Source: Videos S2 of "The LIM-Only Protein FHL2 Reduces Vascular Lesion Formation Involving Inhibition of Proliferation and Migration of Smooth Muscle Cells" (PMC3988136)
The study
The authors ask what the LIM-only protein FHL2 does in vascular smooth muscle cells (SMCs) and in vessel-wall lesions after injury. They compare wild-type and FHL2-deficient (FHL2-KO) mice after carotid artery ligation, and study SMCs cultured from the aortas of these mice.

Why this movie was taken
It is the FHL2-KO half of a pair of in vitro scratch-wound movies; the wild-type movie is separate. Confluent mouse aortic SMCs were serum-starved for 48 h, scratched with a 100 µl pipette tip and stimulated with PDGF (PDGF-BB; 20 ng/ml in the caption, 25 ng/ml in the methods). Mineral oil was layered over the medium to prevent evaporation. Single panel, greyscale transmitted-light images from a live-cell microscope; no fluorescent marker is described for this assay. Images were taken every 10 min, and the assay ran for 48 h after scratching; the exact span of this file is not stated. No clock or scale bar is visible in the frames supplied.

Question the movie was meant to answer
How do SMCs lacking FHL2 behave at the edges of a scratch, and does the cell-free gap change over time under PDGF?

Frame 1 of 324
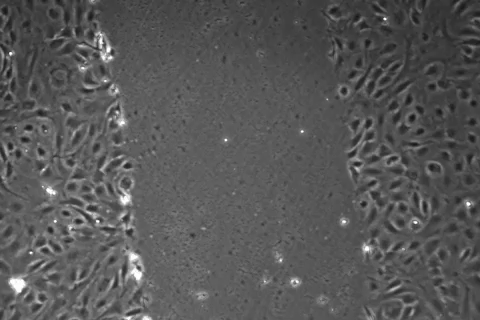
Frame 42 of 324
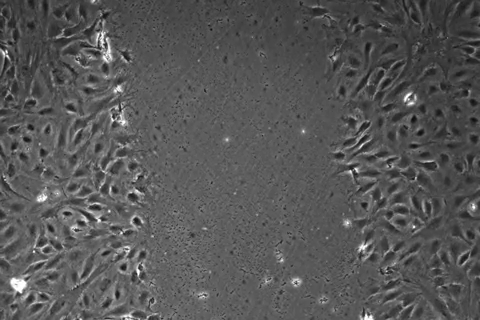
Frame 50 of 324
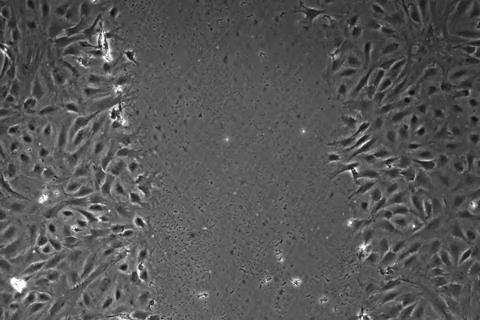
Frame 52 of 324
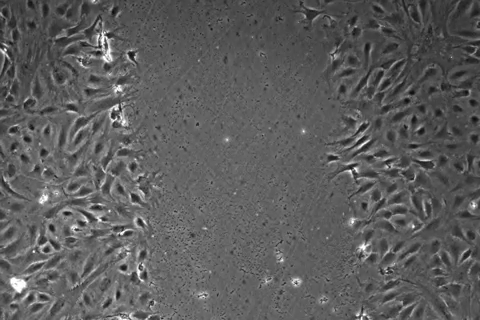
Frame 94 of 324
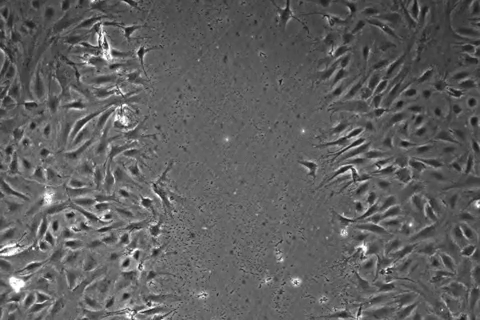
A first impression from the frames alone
The branched leader may originate from a ring-shaped, damaged-looking cell at the cut edge. A large round, ring-like cell sits at the cut edge in frames 1-28. By frame 37 it is replaced by ragged dark patches at the same place. Over frames 47-74 the patches move outward, and by frames 84-94 the long, branched leader occupies that spot. If this is one cell, a cell scraped or partly detached by the tip recovered, became a leader and later divided in the wound (frames 299-309). Damage-induced calcium entry or local matrix loss could favour leader fate, but that is a guess. Alternatively, the ring cell died and a neighbour crawled through its remains. The notes do not trace where this leader came from.

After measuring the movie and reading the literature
One flat edge cell became the leader
In one movie, one ring-shaped cell at the cut edge can be followed as it flattens, crawls out as a branched leader and divides about 30 hours in, but nothing tests whether it was damaged, and the two other leaders traced began as ordinary-looking edge cells.

Whether the tip damaged this cell cannot be tested in this movie: there is no dye, the first 14 frames are blurred, and the delay from scratch to frame 1 is unknown. What can be tested is where the leader came from.

Only 195 of 324 frames are distinct, so the movie covers about 32 h. One ring-shaped cell sits on the KO margins, and that one became a leader (1 of 1). In focus it is a mottled, low-contrast disc with dark area 120 px, within the upper tail of 284 bodies.

In successive images the disc puts out a fringe on the wound side at about 2.2-2.5 h, breaks visually into dark patches at about 3 h, spreads as a ragged lamella at 4-5 h and is the branched leader by 8-9 h. The patches are best read as a spreading cell, not debris. No lysis or bright rounding occurs at the site: 0-27 bright pixels, against 238 when the cell later enters mitosis.

Two trackers carry the ring forward to the leader's upper body (flow; subpixel patches, 3-4 px from the point picked by eye), and four neighbours end elsewhere. Some measurements go the other way. Points on the leader's middle and lower body do not return to the ring (29% and 0% by flow; about 20 px away by patches). Backward tracking also misses known controls by 9-25 px, so this is a weak test, but identity rests partly on the eye. After frame 120 an arm of the leader thins and separates as a rod, which never advances or divides and is last seen, probably, as a small dot; a shed fragment is likelier than a second cell. The main body, followed by eye, rounds at 297-300 and divides at 302-309.

On damage, the only count available speaks against a need for it: the two other leaders traced in this movie started as compact, dark edge cells (0 of 2 ring-shaped). The wild-type movie has no ring-shaped edge cell, so it cannot test the link. A brief, resealed wound remains possible.

The source paper plots closure rates only; Figure 5 and all five supplements hold nothing on single leaders. Damage-induced leadership is proposed for epithelia, and rounding, spreading and migration of single smooth muscle cells is documented. What is left as new is a single traced cell. It answers the first reader's tracking question, but it is ordinary wound-edge behaviour. Marking wounded cells with an impermeant dye at scratching, over many edge cells, is the missing test.

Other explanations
1. A tip-damaged cell recovered and damage made it leader (0.08-0.1). For: it sits at the cut beside a bright heap (87 pixels >180 at frame 1) that clears by frame 10-14; damage-induced p53 is reported to instruct epithelial leaders. Against: 2 of 2 other leaders came from compact, dark, ordinary-looking edge cells; no marker; n=1.
2. Ring cell died and a neighbour crawled through (0.05). Against: no lysis, and four neighbours stay separate. For: low contrast at 35-50 and incomplete backward tracking.
3. Two overlapping cells in the ring or leader (0.07). For: the leader's upper arm separates as a thin rod from frames 140-150, and the lower leader body does not track back to the ring. Against: the rod never advances or divides, shortens by 232-240, and from 249 only a small bright dot is left near that place, which suits a shed cell fragment (inference).
4. Focus artefact alone (0.02). The bright ring of frames 1-14 is exaggerated, but a disc persists in focus at 15-27.

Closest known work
Nearest, opened: PMC9091983, commentary by authors of Kozyrska et al., Science 2022 (original not opened). Same: scratched monolayer, edge damage proposed to specify leaders, through p53/p21. Differs: epithelium with a reporter; leaders are cell-cycle delayed and eliminated. Here a smooth muscle cell, no reporter, and the leader divides.
PMC5088226, passages read: single isolated smooth muscle cells round up, spread and migrate. Same: one cell's shape change into a motile branched cell. Differs: no scratch, 1-3 days.
PMC6110746, passages read: epithelial leaders chosen by follower pulling, with a confinement lift-off assay. Differs: epithelium, no ring cell.
PMC3776555 and PMC6223217, abstracts only: wounded cells reseal. PMC7996888, abstract only: phase-contrast scratch trajectories.
Left as new: only one traced example, ring-shaped edge cell to dividing leader.

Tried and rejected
Integer-step template matching was discarded: it froze and lost visible moving controls. TV-L1 flow (whole-frame run, a check, gave no output; crops) fails on the two fast leaders (ended at (324,161) not (348,153), and (314,11) not (333,10)), so those two were traced by eye. The subpixel tracker works forward on slow cells but is poor backward.
The second ring-like body at about (62,76), behind the edge, was used earlier as a control; I now give it little weight: its centre is paler and its rim darker than the edge ring, it drifts to about (68-70,67-69), and it was followed to frame 100 only (under 10 h), not the 17 h stated in my first version.
Drift and duplicated frames were checked and do not explain the sequence.

